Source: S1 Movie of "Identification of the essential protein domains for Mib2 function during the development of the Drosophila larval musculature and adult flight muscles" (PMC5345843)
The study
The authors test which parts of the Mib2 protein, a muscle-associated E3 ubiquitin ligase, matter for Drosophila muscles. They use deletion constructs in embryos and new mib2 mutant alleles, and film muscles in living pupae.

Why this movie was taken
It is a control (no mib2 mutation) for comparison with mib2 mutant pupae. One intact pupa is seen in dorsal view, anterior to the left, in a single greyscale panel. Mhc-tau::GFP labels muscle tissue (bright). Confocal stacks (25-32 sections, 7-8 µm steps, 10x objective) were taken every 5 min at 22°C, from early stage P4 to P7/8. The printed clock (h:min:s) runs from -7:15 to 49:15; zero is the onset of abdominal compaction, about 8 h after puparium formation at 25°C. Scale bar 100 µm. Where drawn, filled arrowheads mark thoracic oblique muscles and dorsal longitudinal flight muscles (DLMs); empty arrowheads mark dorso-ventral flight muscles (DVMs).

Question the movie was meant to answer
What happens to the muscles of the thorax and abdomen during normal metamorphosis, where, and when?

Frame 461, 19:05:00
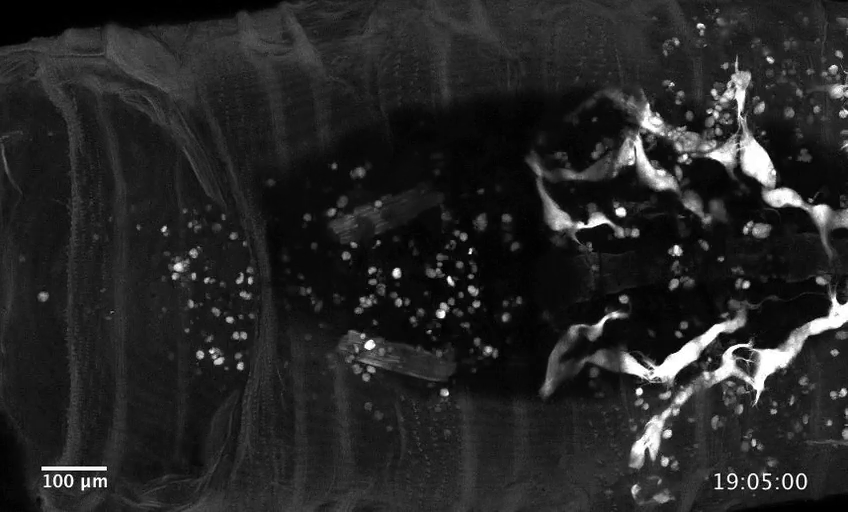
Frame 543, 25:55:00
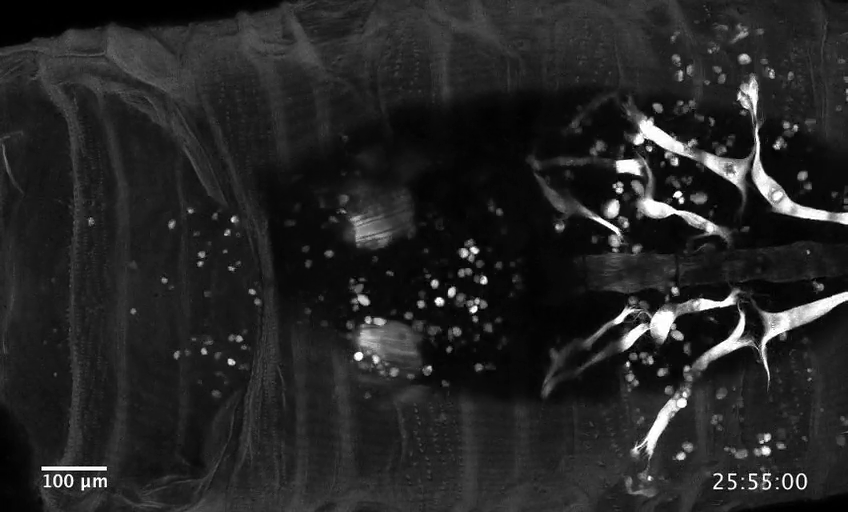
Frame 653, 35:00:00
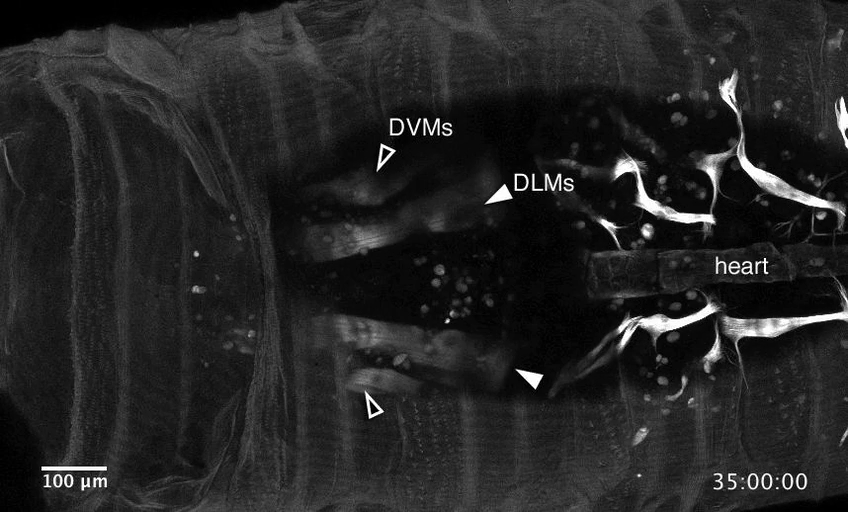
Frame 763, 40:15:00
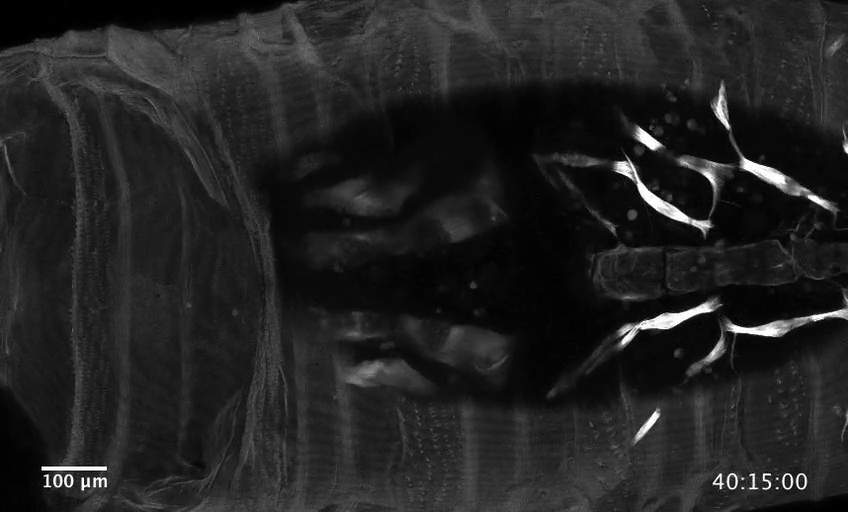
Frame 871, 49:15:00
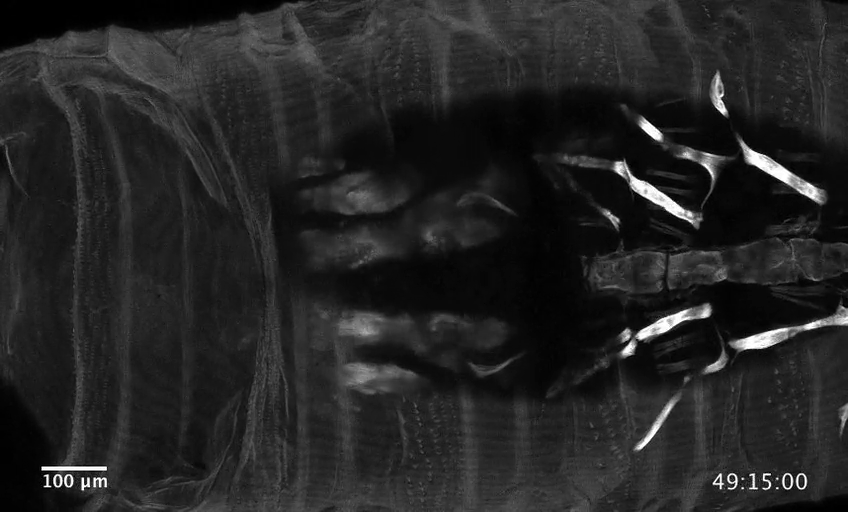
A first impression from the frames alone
An oblique looks broken on both sides, then becomes continuous again. Seen: the fibre thins and appears to break at about 32-33.5 h. A medial stub and a dim lateral piece remain at 35:00. The lateral piece brightens into a bar from about 36:45, and a continuous fibre spans the gap from about 43 h on both sides. Inference: the most likely explanation is an extremely thin or deep link that later thickens. True severing with regrowth, or a new fibre bridging two stumps, would be more surprising. The bilateral match argues against chance damage.

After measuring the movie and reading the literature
A thinned muscle fibre may only look broken
During metamorphosis one surviving larval muscle fibre on each side of the front abdomen thins until its middle drops out of the picture for hours and then shows again; a faint link was measurable on only one of the two sides, so a thin hidden link is more likely than a cut that rejoins, but this is not proven.

What cannot be settled comes first: these are projections, so whether the fibre stays physically continuous is not testable here. A faint link inside the gap was measured in 1 of 4 gapped fibres.

During fly metamorphosis most larval abdominal muscles die, but a few dorsal obliques survive, waste and regrow. Published live imaging gives a fall in median diameter from 84 to 24 um by +50 h after head eversion, then recovery. Does the front-most lateral oblique break during that wasting and later heal?

The gap is real in the picture on both sides of the control. On the upper side it opens by frames 623-625. On the lower side a beaded neck, with round bright cells attached, opens between about 631 and 643. Both look bridged near 43 h.

A clean break followed by clean rejoining is not what is seen. From 701 the upper gap carries a dim band, 36-57 grey levels at 719-757 against 4-5 on control lines. Afterwards the link is intermittent: the lower fibre is bridged at 43:15, open at 45:55-46:25, bridged at 46:55, open at 48:35 and bridged at 48:55. The lateral pieces of the two sides also dim and recover together (rho 0.87, autocorrelated and without a valid control). These features fit a very thin fibre, partly at the edge of the imaged slab.

Several measurements go against that. For 2.5 h (621-651) no upper link is established. The lower gap shows none above its controls for about 8 h, and its medial stub has a loose-looking tail. The dimmed fibre is hardly wider, although defocus should broaden it, and no whole-stack shift was found. The S2 profile failed.

Similar gaps followed by continuity appear in 2 of 4 other movies, on one visible side each: the second control S2, much later (to 57 h), and mutant S4, beaded at 36-38:30 and continuous by about 39-41 h. S3 and S5 could not be assessed.

The best account is a neck too thin to record with 7-8 um steps and a low-power lens (about 60%; inference). True separation with re-bridging stays at about 22%, a mainly optical gap at about 18%. Gut muscles do fragment and re-fuse, so separation is not absurd.

The source paper says only that these muscles 'appear to be remodeled'; Fig 7A3 shows the gap at 35 h without comment. What is left as new is small: where and when one wasting fibre seems to lose its middle.

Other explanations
R1, true severing with regrowth or re-bridging (including by a new fibre): about 22%. FOR: empty lower gap, loose tail, 2.5 h without an established upper link, gaps in S2 and S4. AGAINST: dim upper band from 701; intermittent signal after bridging (a weak, changing bridge could also do this). A new adult fibre as the bridge is unlikely: those seen run antero-posteriorly, off the oblique axis.

R2, mainly optical (slab edge, focus, or shadowing by overlying cells) without special thinning: about 18%. FOR: abrupt bar ends, left-right co-fading. AGAINST: visible thinning and beading before the gap; S4 gap lacks sharp cut ends; width not clearly broadened; case brightness steady at 32.7-33.1.

R3, handling or laser damage: very unlikely; both sides within about 1-1.5 h, and two other animals.

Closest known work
Nearest: PMC4785973 (opened): same persistent dorsal internal oblique muscles, live maximum projections, atrophy to a minimum at +50 h then regrowth. Differs: whole-fibre averages; no local gap in the passages read. Left as new: only the location and timing of an apparent mid-fibre gap in the front-most lateral oblique.
PMC5249261 (opened): same muscles disassemble contractile and T-tubule systems by 1 d APF and rapidly re-differentiate after 3.5 d.
PMC3521216 (opened): earlier live imaging of the same atrophy.
PMC10051031 (opened): gut longitudinal muscles truly fragment into mononucleate cells and re-fuse, and it cites alary muscles; precedent for R1 in other muscles.
PMC10822924, PMC5504860: seen in search only, not opened.

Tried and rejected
Fixed-path kymograph and first profiles were misregistered; replaced by a check. The control-fibre area was invalid (0-1 px in the frames listed), so its correlations (-0.27, -0.21, -0.37) are not used and left-right co-fading has no internal control. Oval-boundary estimates partly saturated. S2 gap profile failed: ridge 1-8 at 741-841 against shams 15-30, in a crowded field, so it supports no link there; S2 rests on median images. Width test did not show the clear broadening that defocus predicts. No whole-stack z-shift was demonstrated. S4 gap was viewed, not profiled.

